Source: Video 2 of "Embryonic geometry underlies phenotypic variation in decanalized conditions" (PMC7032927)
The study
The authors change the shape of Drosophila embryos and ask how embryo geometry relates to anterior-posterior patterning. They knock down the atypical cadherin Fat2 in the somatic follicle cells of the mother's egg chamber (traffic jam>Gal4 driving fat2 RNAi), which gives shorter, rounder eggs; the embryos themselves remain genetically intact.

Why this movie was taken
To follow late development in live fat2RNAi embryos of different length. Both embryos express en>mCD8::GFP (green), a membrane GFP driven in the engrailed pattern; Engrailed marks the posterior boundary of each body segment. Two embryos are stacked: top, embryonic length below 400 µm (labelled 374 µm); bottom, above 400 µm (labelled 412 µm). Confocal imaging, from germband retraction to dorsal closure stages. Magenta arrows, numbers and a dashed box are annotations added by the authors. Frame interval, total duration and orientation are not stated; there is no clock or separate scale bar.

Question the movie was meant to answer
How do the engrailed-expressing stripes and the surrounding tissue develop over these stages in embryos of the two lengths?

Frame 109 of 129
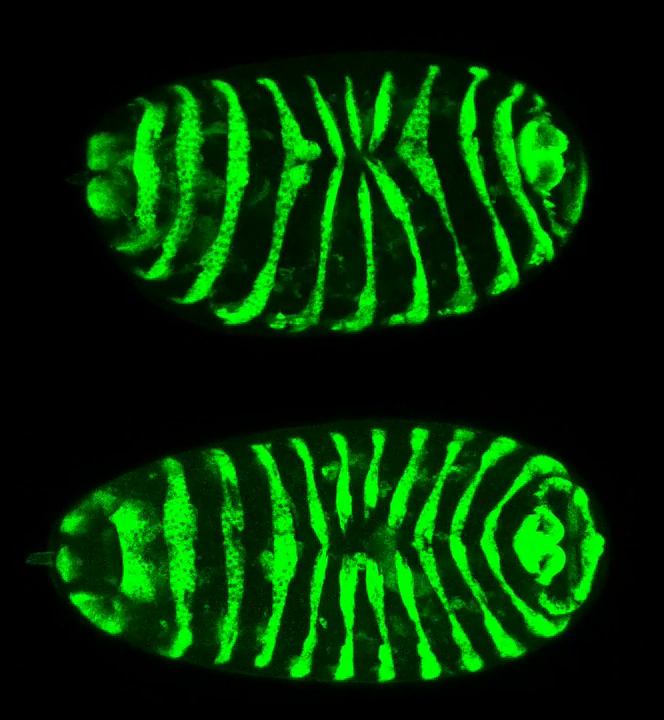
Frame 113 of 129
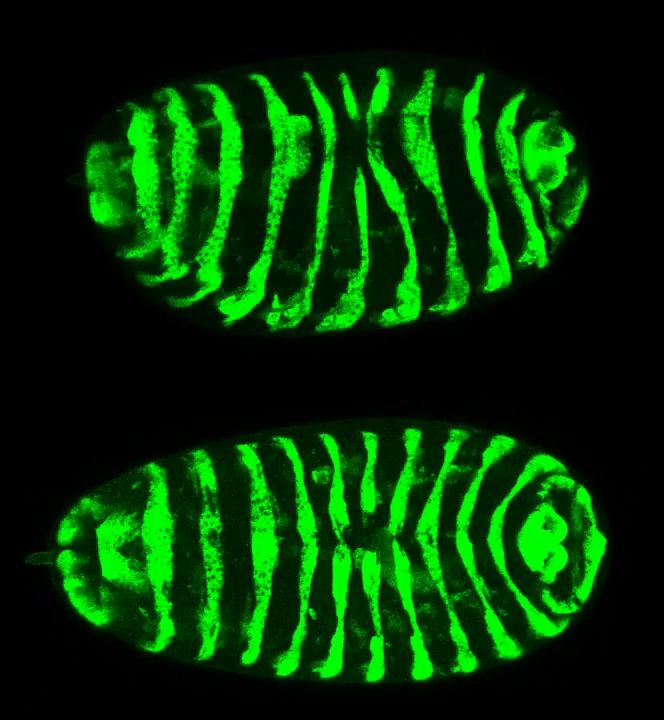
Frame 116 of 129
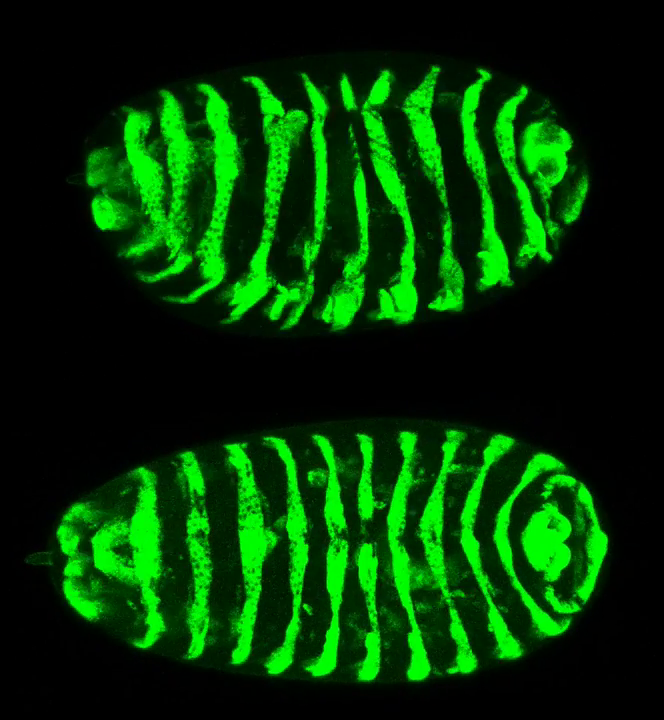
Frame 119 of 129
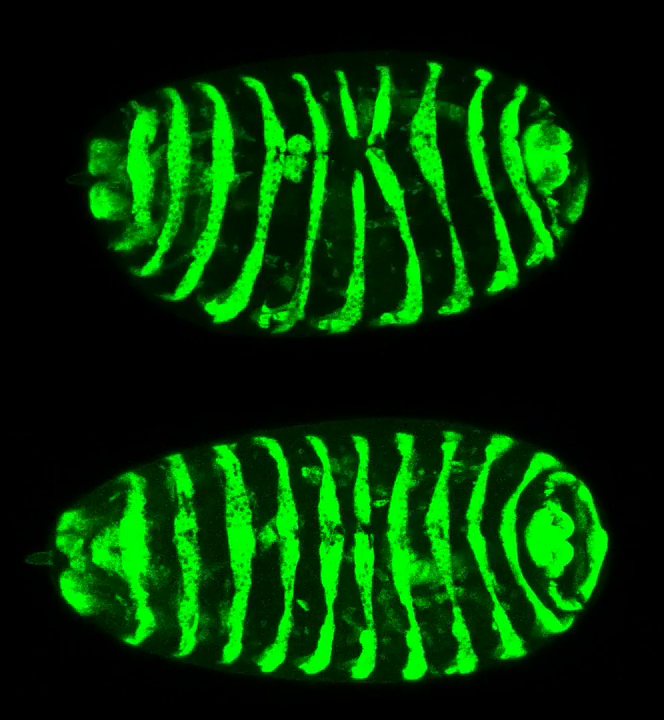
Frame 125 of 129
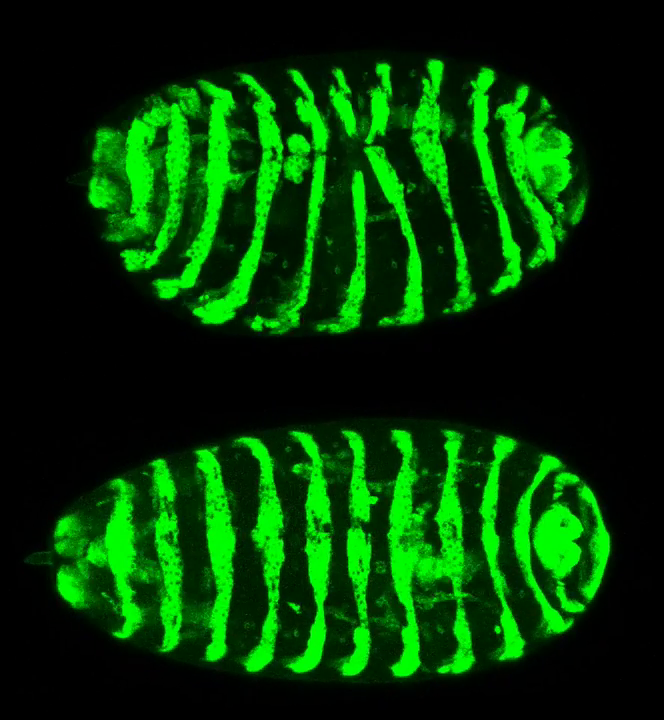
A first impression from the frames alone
Body twitching starts while the back is still open: muscle and epidermal timetables separate. Seen: the shorter embryo leads in retraction, first stripe fusions and head involution, but loses its lead at the end of closure. It alone twists and buckles reversibly while a hole remains; the longer embryo stays smooth as it seals. Established: in normal development closure is essentially complete before strong muscle movements. Inference: the neuromuscular schedule kept running while closure slowed, so this is not a uniform delay. Slow closure could come first and twitching then prevent completion, or twitching could be the primary cause.

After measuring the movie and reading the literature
Short fly embryo twitches before its back seals
In the one very short fly embryo filmed, muscle-like jerks begin while a gap in the skin pattern along its back is still visible, but the film of the longer embryo ends too early to show whether this order is special to short eggs.

The test that matters most cannot be run: the longer embryo is not filmed long enough to see its own first movements, and there is only one embryo of each length. No claim about egg length and muscle timing can therefore be made.

What is seen, in 1 of 1 short embryo, is this. After duplicated frames are removed, the tissue closes smoothly until about frame 106, shows possible small reversals at 107-112, and from 112-113 clearly jerks away and back, with displacements up to 8-10 pixels (6-7 µm) per time point and buckled stripes at 116, 121 and 125. The longer embryo in the same frames does not, so the stage is not responsible. A gap between the central pair of stripes remains, 22-35 pixels at most resting frames, though the tips nearly meet at 121. With only Engrailed stripes labelled, open skin is not shown, and muscle is inferred.

The contrast with the longer embryo is expected from age alone. The short one leads by 11-15 frames at other landmarks, so the longer one should start to move at about 123-128; film ends at 127.

Did closure fall behind before the jerks? Probably. The longer embryo is nearly continuous by about 119, equivalent to 104-108 in the short one, when its gap was 26-31 pixels. But the stage match is by eye, the gaps were measured differently, the longer embryo still scored 23-24 pixels at 116-118, and the earliest small reversals overlap this window. This weakens, without excluding, twitching as the primary cause. Whether twitching later hinders sealing is untested: the gap is 22 pixels at 112 and 35 at 127, but only 25 at 122.

Other movies do not decide. In Video 1 the round embryo's back cannot be read, and its movement onset as a fraction of time to hatching is earlier than wild type by two measures and later by a third. Video 3 has no short round eggs; 4 of 4 embryos show no jerk with an open back.

The source paper reports the closure defect below 400 µm, shows it in Figure 1E and plots it in Figure 5H; I found no mention of movement. Nearest independent work: embryos arrested by low oxygen still form twitching muscle (PMC4670008). Normally contractions follow head involution, and the earliest are myogenic. The only thing left as new is the visible overlap of jerks and gap in one embryo: a modest case of a known kind.

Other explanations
1. Right-censoring explains why the longer embryo does not jerk. Adding the 11-15 frame lag to 112-113 predicts its onset at about 123-128; film ends at 127. About 0.75. It removes the claimed contrast between lengths.
2. Twitching is the main cause of failed closure. Against: the gap was probably already behind at 104-108. For: possible small reversals from 107-110. About 0.12. A secondary effect on sealing is untested, about 0.2: the resting gap is 22 px at 112 and 35 at 127, but 25 at 122, inside the pre-jerk range of 22-26.
3. Passive rolling in a round shell. Rolls occur before muscle stage (short embryo, frames 67-68, 10 px; Video 1 fat2RNAi, 131-140), without a raised reversal index. Late events return and buckle. About 0.12 as the whole cause.
4. The gap is a dimple or an unlabelled seam, not open skin. Tips nearly meet at 121; dark midline seams form in the longer embryo too. Authors call it a closure defect. About 0.35.
5. Stage drift or shared disturbance: the neighbour does not move in the same frames. About 0.03.
6. Early muscle onset due to egg shape. Video 1 is mixed, n = 1 each and assuming one time base: first reversals at 222-232/382 (0.58-0.61) in fat2RNAi vs 197-202/315 (0.63-0.64) in wild type, slightly earlier; activity above 1.5 times baseline 232/382 (0.61) vs 214/315 (0.68), earlier; above twice baseline 281/382 (0.74) vs 223/315 (0.71), later. In raw frames fat2RNAi is later. Not excluded, about 0.12.

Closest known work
Nearest: PMC7032927 (source, opened by passages and three figures): the closure defect and its length dependence are already there. Left as new: only that jerks are visible in the Video 2 short embryo while the stripe gap persists (n = 1).
PMC4670008 (opened, passages): low oxygen changes the relative timing of embryonic events, and embryos that arrest with trachea problems still generally form functional, twitching muscle. Same kind (muscle continues when other morphogenesis fails); different cause, not about dorsal closure in the passages read.
PMC3998915 (opened, passages): muscle contractions listed in stage 17 after head involution; relative timing uniform with temperature.
PMC11175612 (opened, passages): movement onset 14-16 h after laying, early myogenic then neurogenic phase.
PMC3140500 (opened, passages): live RNAi screen with arrested closure; no twitching in the passages found.
PMC6027880, PMC9553006, PMC5339884 (opened, keyword passages): closure genes; nothing on twitching with an open back found.
PMC6073635: abstract only.
Muscle activity in closure mutants is background knowledge here, not a tested citation.

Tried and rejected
Optical flow on all file frames was broken up by duplicates; redone on unique frames. The automatic column-gap measure failed in the short embryo because slanted neighbouring stripes enter the columns; contour tips used instead, with 116 invalid and 113 and 121 distorted by motion. The reversal index was checked on visible positives: it rises in both Video 1 embryos once movement starts. My earlier claim that the gap re-widened after twitching is withdrawn as a finding: frame 122 (25 px) lies in the pre-jerk range. My earlier claim that Video 1 shows no sign of early movement is also withdrawn: the fractions are mixed. Twitching with an open back could not be established in Videos 1 and 3. Searches gave no direct match.

